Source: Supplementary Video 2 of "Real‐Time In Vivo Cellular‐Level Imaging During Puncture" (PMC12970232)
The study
The authors build a 125 µm multimode-fibre imaging probe into a 25-gauge biopsy needle and image organs of anaesthetised mice during puncture. A neural network sorts the images into normal or tumor tissue.

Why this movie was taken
To run the classifier while imaging colon in vivo. It was trained on colonic mucosal and muscularis layers. One mouse in the study carried a colon tumor (CT26.WT cells); whether all footage comes from that mouse is not stated. Green is pseudocolour for fluorescence of indocyanine green, a dye injected into the tail vein (785 nm excitation, 810 nm emission); in the study it is described as mainly within blood vessels during circulation. Images are built by point scanning a focused spot, then denoised. The screen shows nine windows in chronological order, each with the classifier's printed label above it; they are successive images, not nine samples. Field of view is roughly a hundred micrometres; no scale bar, clock or frame interval is given.

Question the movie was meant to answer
How do brightness and texture of the colon images vary during imaging, and how do the printed labels relate to them?

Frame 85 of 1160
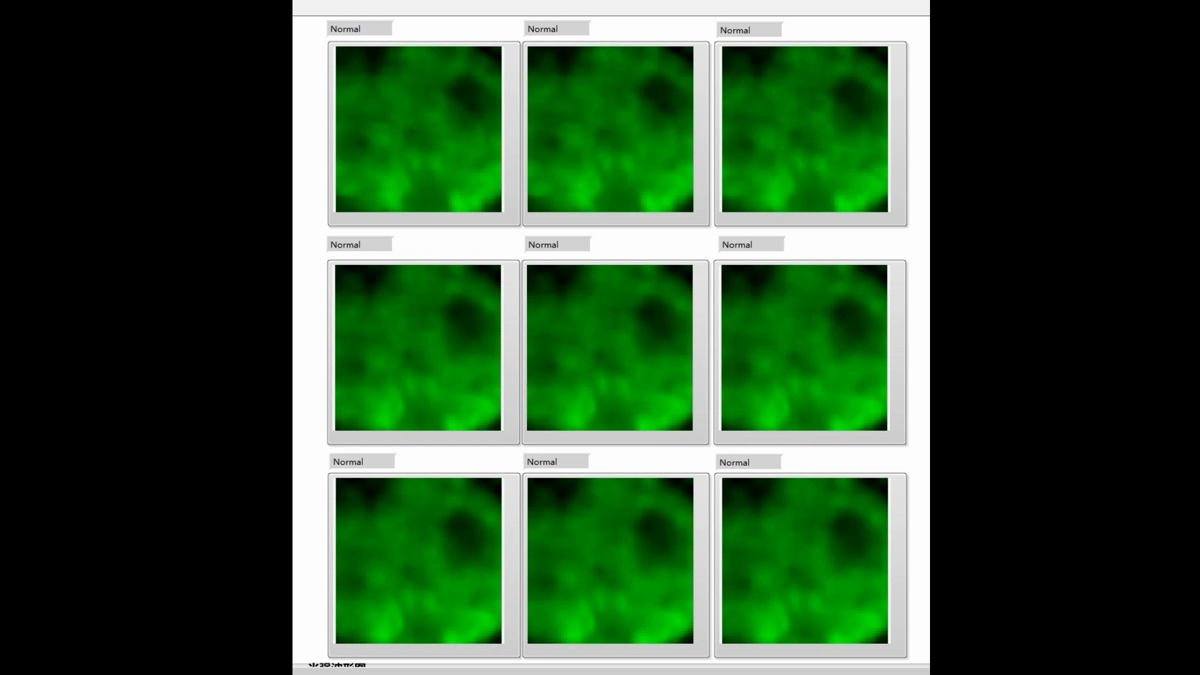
The mouse colon wall is being viewed from a needle-tip fibre, in a patch roughly a hundred micrometres wide that the authors' opening title identifies as normal colon. In the mucosa, epithelial cells line tube-shaped crypts that absorb water and secrete mucus, and capillaries run in the connective tissue around them; deeper down, smooth muscle with its own sparser capillaries propels the contents (PMC10272736). Injected indocyanine green binds plasma proteins, so its signal should mainly report blood, plus any dye that has leaked into the tissue. The experiment asks whether this dye pattern, as it varies during imaging, lets a classifier tell normal colon from tumor.

At present the tissue holds dye almost throughout, as a diffuse, low-contrast signal with stronger patches along one edge and one rounded dye-poor area about a quarter of the field across. That area could be a crypt, whose epithelium contains no vessels, but a poorly perfused or out-of-focus spot would look similar, and no discrete capillaries are resolved to decide, or to tell mucosa from muscle. The dark corners may be the limit of the fibre's round field rather than bloodless tissue. The same structures persist through all nine successive images while drifting by about a twentieth of the field, so the probe is holding one site against slowly shifting tissue. Every label reads Normal, agreeing with the title, but neither is histology shown here.

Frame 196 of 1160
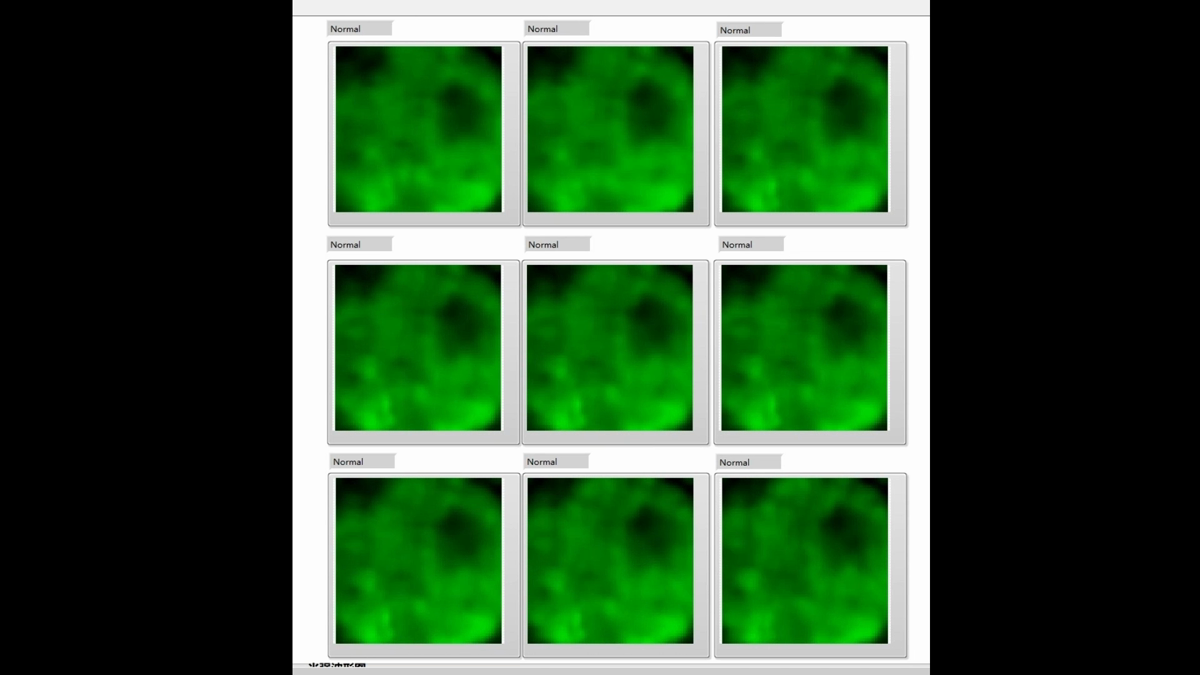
The colon wall keeps drifting slowly under the probe, by about another twentieth of the field, while its dye pattern changes only in detail. The rounded dye-poor area survives every successive image and moves with its surroundings, which argues against a brief gap in blood flow and favours a fixed feature such as a crypt, though a lastingly underperfused spot remains possible. Its outline has also changed slightly.

Along the brighter edge, tissue that earlier showed two strong patches with a dim gap between them now gives a more continuous signal, and a few small bright spots have appeared beside it. Since the tissue is moving, dye-filled vessels probably entered the focal plane or the field; slow leakage of dye into the gap could look similar. A general rise in dye is unlikely, because the mean signal over the field is essentially unchanged. The network still calls all nine images Normal, so its call tolerates this local change in texture.

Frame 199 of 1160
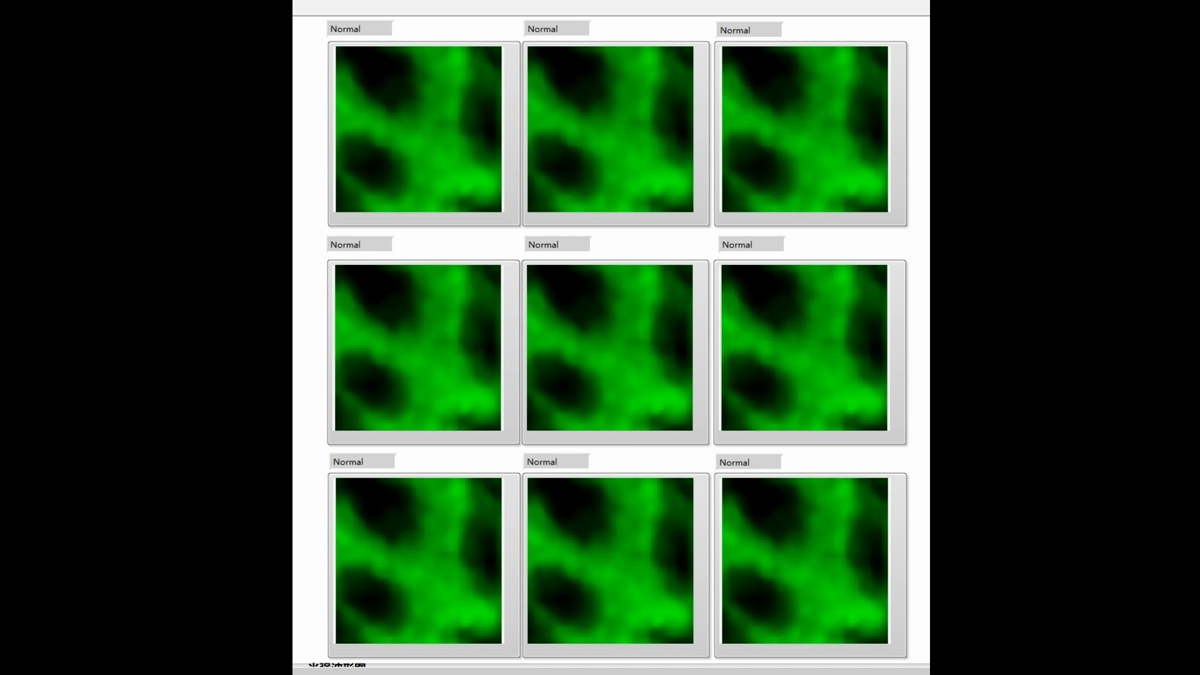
The movie has cut to a different patch or depth of colon wall. All nine images were replaced together, whereas within a clip the windows refresh one at a time, so this is a new recording and not a movement of the probe, crypts or vessels. The interval omitted is unknown. Dye-rich tissue now forms broad, joined bands around three dye-poor areas, two rounded and one elongated at the field's edge.

The arrangement fits colonic mucosa better than the earlier diffuse view did. In the mouse colon, capillaries near the mucosal surface form joined, honeycomb-like rings around the crypts (PMC10272736); the dye-poor areas, roughly a third of the field across, would be crypts and the bands the vascularised connective tissue between them. The bands look wider than single capillaries, so they probably blend several vessels with some leaked dye. Without visible epithelium or flowing blood, avascular gaps between larger vessels remain possible.

The dye-poor areas are nearly black, so little dye seems to have entered them, although sharper focus would also raise contrast. The pattern holds steady across all nine images, and the network calls every one Normal despite a very different texture at a similar mean brightness.

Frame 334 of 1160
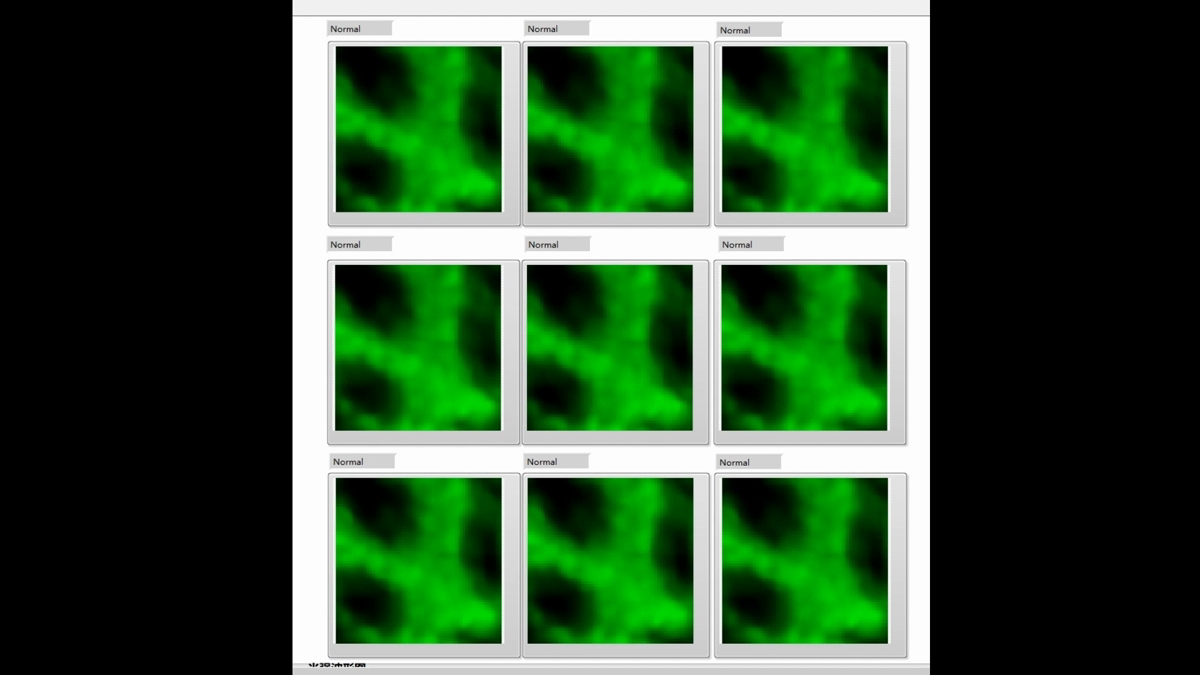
The colon wall is now being nudged back and forth beneath the fibre while its architecture holds. After a steady start, the whole pattern shifted by about a twentieth of the field and mostly returned, and it has just shifted the same way again. Such reversibility suits breathing, a gut contraction or movement of the probe; without a clock these cannot be separated. Beneath this, the lower rounded area has crept toward the field's edge by a few hundredths of the field, which suggests slower tissue relaxation or probe drift.

The band separating the two rounded areas has become narrower and beaded, with small bright spots along it, while dye signal in the upper part of the broad neighbouring band has dimmed slightly. The beads stand out more during each shift, so a small change in focal depth probably brings different vessel segments into view. Uneven plasma filling could also make beads, but flow is not resolved here.

The dye-poor areas have not filled in, so substantial dye leakage into them is not evident, consistent with crypts enclosed by epithelium but not proof of them. All nine labels remain Normal, so the network tolerates this finer texture too.

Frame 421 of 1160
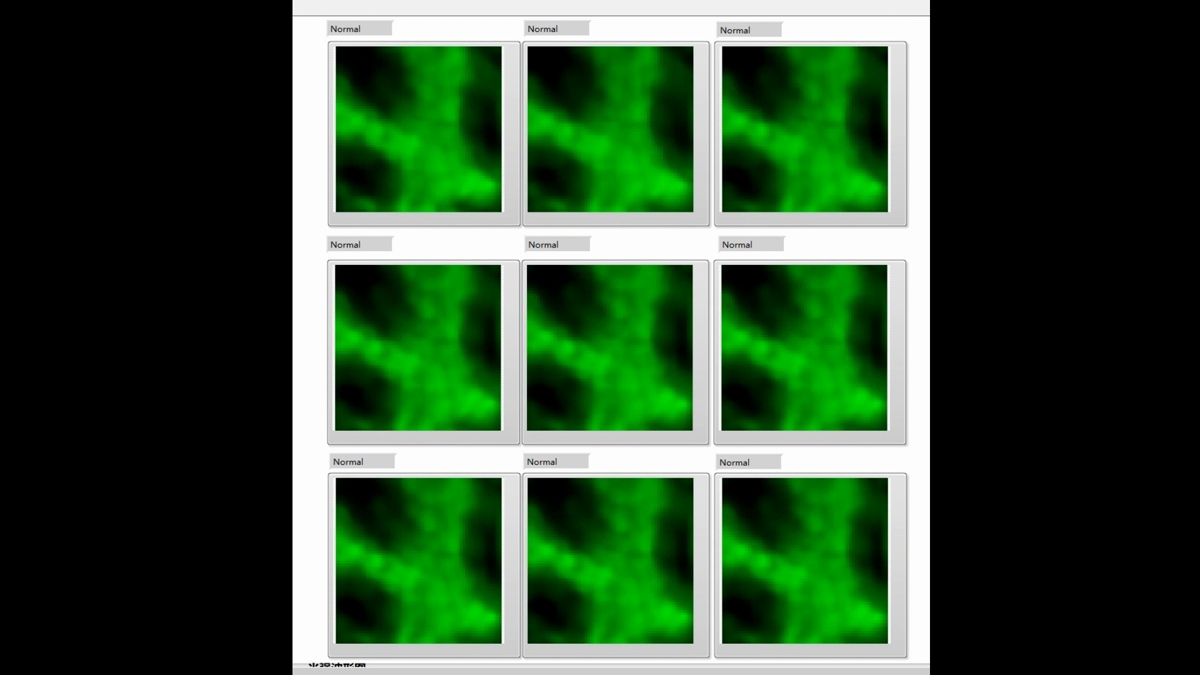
The colon wall makes a third brief shift of about a twentieth of the field and partly returns, roughly eight images after the previous one, and the fine structure of the band between the two rounded dye-poor areas sharpens with it. Bead contrast there rose in a step at this shift and then stayed higher, so a change in focal depth is the best reading. The beads repeat roughly every 15 µm and keep nearly the same places across the nine images. Moving red cells or plasma gaps should reshuffle them, so this weakens the uneven-filling idea and favours fixed structure. Capillary segments crossing the focal plane, or stromal cells that exclude dye, could produce it; denoising may also exaggerate the spots.

The lower dye-poor area has crept slightly farther toward the field's edge, and dye-rich tissue beside it now shows faint streaks, while the upper part of the broad band has become dimmer and more mottled. These opposite local changes suit a small focal shift better than general dye clearance. The lower and edge dye-poor areas remain dark; the upper one has gained a faint haze, still far below the bands, which fits out-of-focus signal, although slight leakage is possible. All nine labels stay Normal.

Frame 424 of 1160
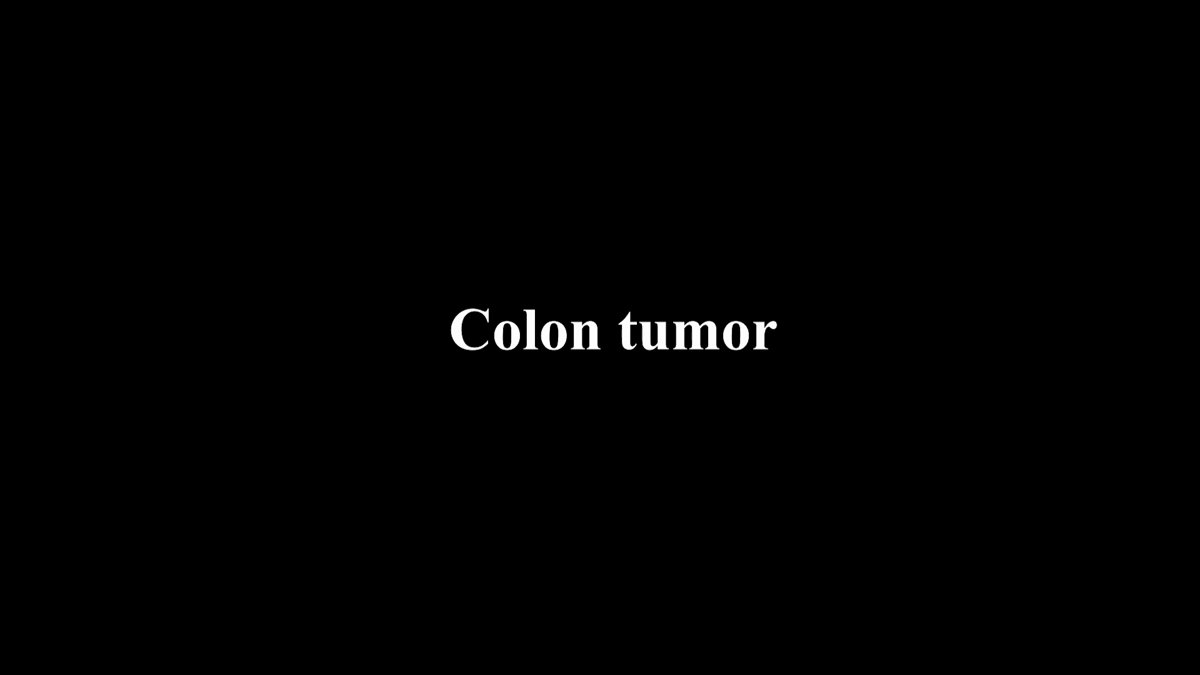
No tissue is in view: a "Colon tumor" title has replaced the colon images, so the disappearance of dye signal is an edit and not loss of perfusion. The title is the authors' identification of the tissue to come, separate from the network's labels, just as the movie's opening title identified the preceding clips as normal colon.

In other work, CT26 tumors are highly vascularised, with disorganised vessels and shunts (PMC3713650). In pancreatic tumor xenografts, indocyanine green leaks from chaotic capillaries, yet the tumors were usually less fluorescent than healthy tissue around them (PMC10344470). If similar processes act here, dye could escape and blur the contrast between vessels and their surroundings, while poorly perfused parts stay dark. The tumor might therefore be either brighter or dimmer than normal colon. Whether the next tissue comes from the same mouse, or at the same time after injection, is not stated, which limits comparison of dye intensity.

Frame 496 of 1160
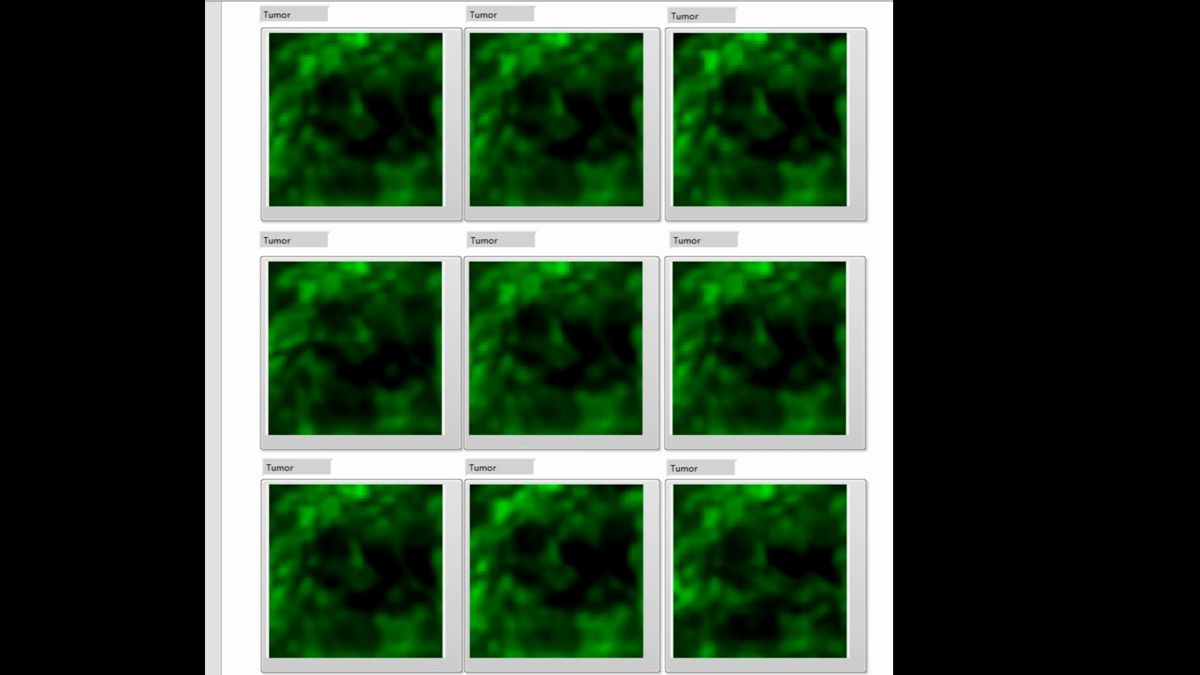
The tissue the authors identify as tumor holds dye in a disordered mosaic: irregular patches, short streaks and small spots surround a jagged dye-poor area crossed by thin strands. The smooth, rounded gaps that suggested crypts are missing, as expected if carcinoma cells have replaced the mucosal architecture. The spots and streaks, very roughly 5–10 µm wide, could be segments of tortuous capillaries or leaked dye outlining cells; no continuous vessel or flow is resolved to decide. The dye-poor area could be a packed cell cluster, a poorly perfused zone or necrosis.

This tissue also moves more. In time order, the first three images are almost identical, the next two are each distorted over part of the field, three return to the starting pattern, and the newest departs again with a displaced, reshaped dark area. Because each point-scanned image can be distorted in one part only, the movements are probably brief compared with one image. Such reversibility suits breathing or gut movement rather than vessel remodelling.

All nine labels read Tumor, agreeing with the title despite these shifts. The mean displayed signal is only about half that of the normal clips, and fine texture is much stronger, so either cue could separate them. Display scaling and time since injection are unknown, so the dimness need not mean less dye in the tissue.

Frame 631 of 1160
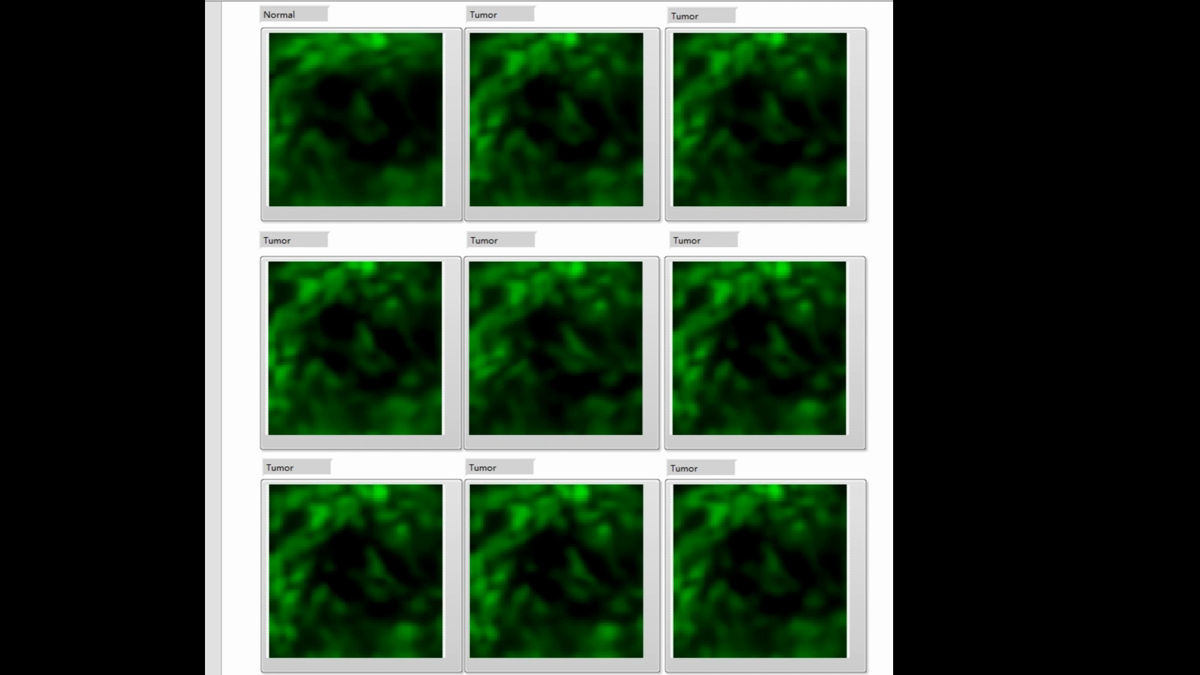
The tumor tissue is jolted repeatedly and then settles into a slow drift, while one image loses its Tumor label without clear evidence of a new site. Midway through, dye-rich tissue in half of one image appeared as long, bright parallel streaks above a displaced dark gap, then the mosaic returned in the next image. That reversal fits a jolt from breathing or gut movement, which may also have stretched the tissue during the point scan. Smaller jolts came before and after it.

More lastingly, the central dye-rich strand has drifted by about a tenth of the field and the dye-poor area now surrounds it on both sides. The patches below have dimmed while spots along the upper edge have brightened. These uneven changes suggest drift with a small depth shift more than general dye clearance.

The image labelled Normal keeps the strand and surrounding gaps. It was taken as the tissue jumped briefly back toward its earlier position, and it is dimmer and among the smoothest seen, with few fine spots. It is therefore probably a misclassification of blurred tumor, although a focal plane containing some normal tissue cannot be excluded. The streaked image, more strongly distorted, stayed Tumor.

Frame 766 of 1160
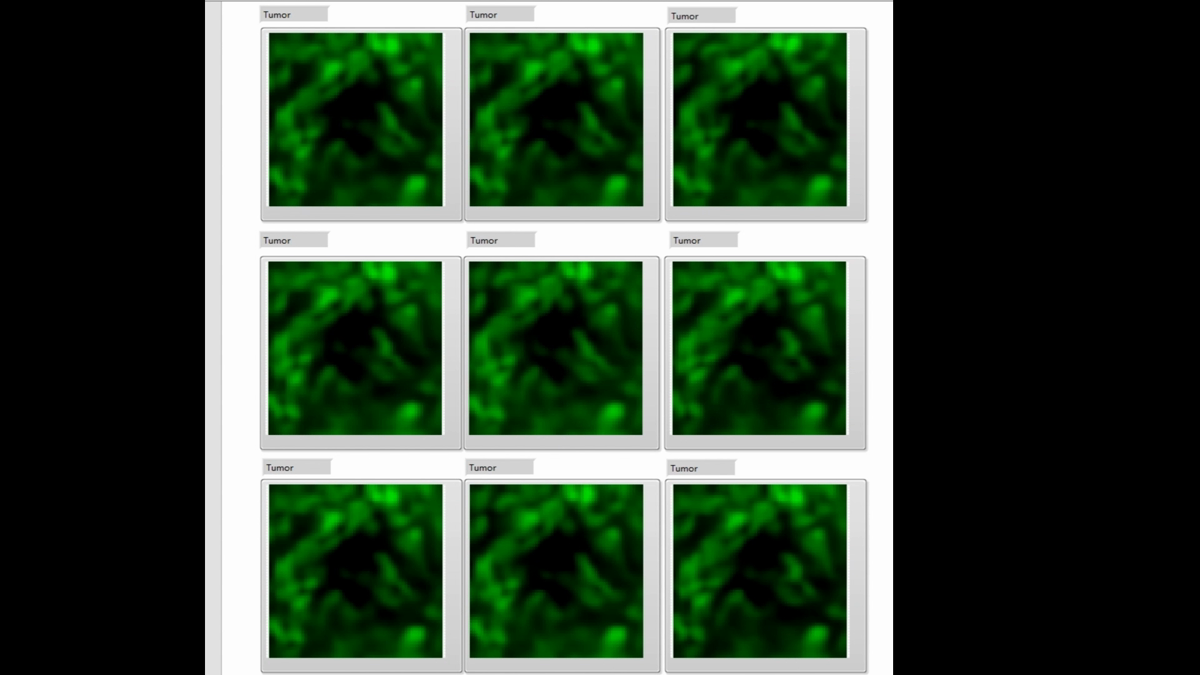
The tumor tissue is creeping slowly under the fibre, without the large jolts seen earlier but with one smaller reversal. The central strand has moved toward the field's edge by nearly a tenth of the field in all, after stepping back partway by about half that amount. Neighbouring spots moved the same way but slightly less, so the tissue has probably also deformed or changed depth. The strand now resolves into a fork that appears as a small loop in some images. Because that shape comes and goes, slight tissue motion is likelier than vessel growth; a branching capillary or dye outlining a few cells could produce it.

A compact patch below the strand has brightened further while the main dye-poor area stays dark. Local focus explains this better than a general rise in dye, though pooling or leakage at the spot is possible. Any leakage into the dark area is too slight to see.

A second isolated Normal label came and went on an image that kept the strand and the dark area. That image was taken as the tissue stepped back, but its brightness and sharpness lie well within the range of images called Tumor, as does the next, nearly identical image. It is probably misclassified tumor, and blur does not explain it. All nine current images read Tumor.

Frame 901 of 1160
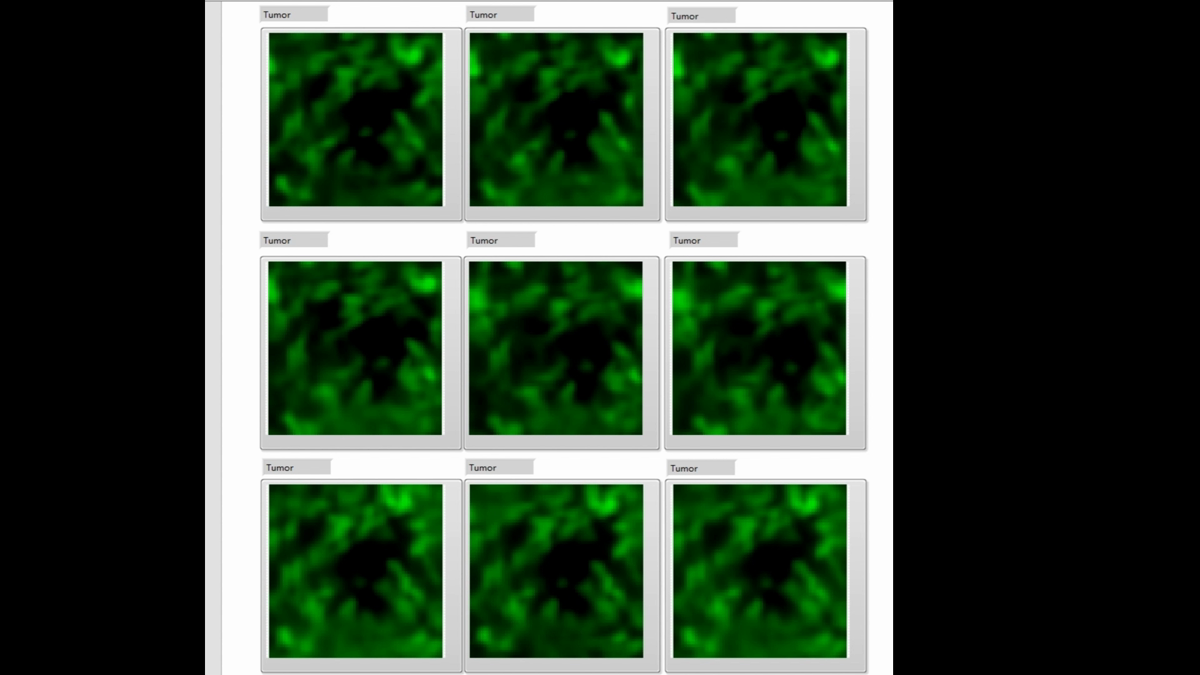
The tumor tissue is sliding sideways under the fibre, first in a step followed by a near pause, then faster in the latest images. The bright patch at the upper edge, the dye-poor area and the forked strand beside it all move the same way, the dark area by about a quarter of the field. New tissue enters from the opposite side, including a bright patch, so these are displaced structures rather than vessels being remodelled. The drift is mostly one-way, suggesting tissue relaxation or probe creep more than breathing.

The pair of bright spots reshapes into a horseshoe and then a compact spot, while the fork breaks into short streaks. As the fast slide begins, the mean signal also drops abruptly by about a quarter. Depth or contact with the probe therefore probably changes too; dye clearance should not be so sudden. A small dye spot inside the dark area, faint before, travels with it. It is therefore a real tissue feature, perhaps a capillary cut across or a little leaked dye among packed carcinoma cells.

The dark area still does not fill with dye. All nine labels read Tumor, so the call survives a substantial change of view and brightness.

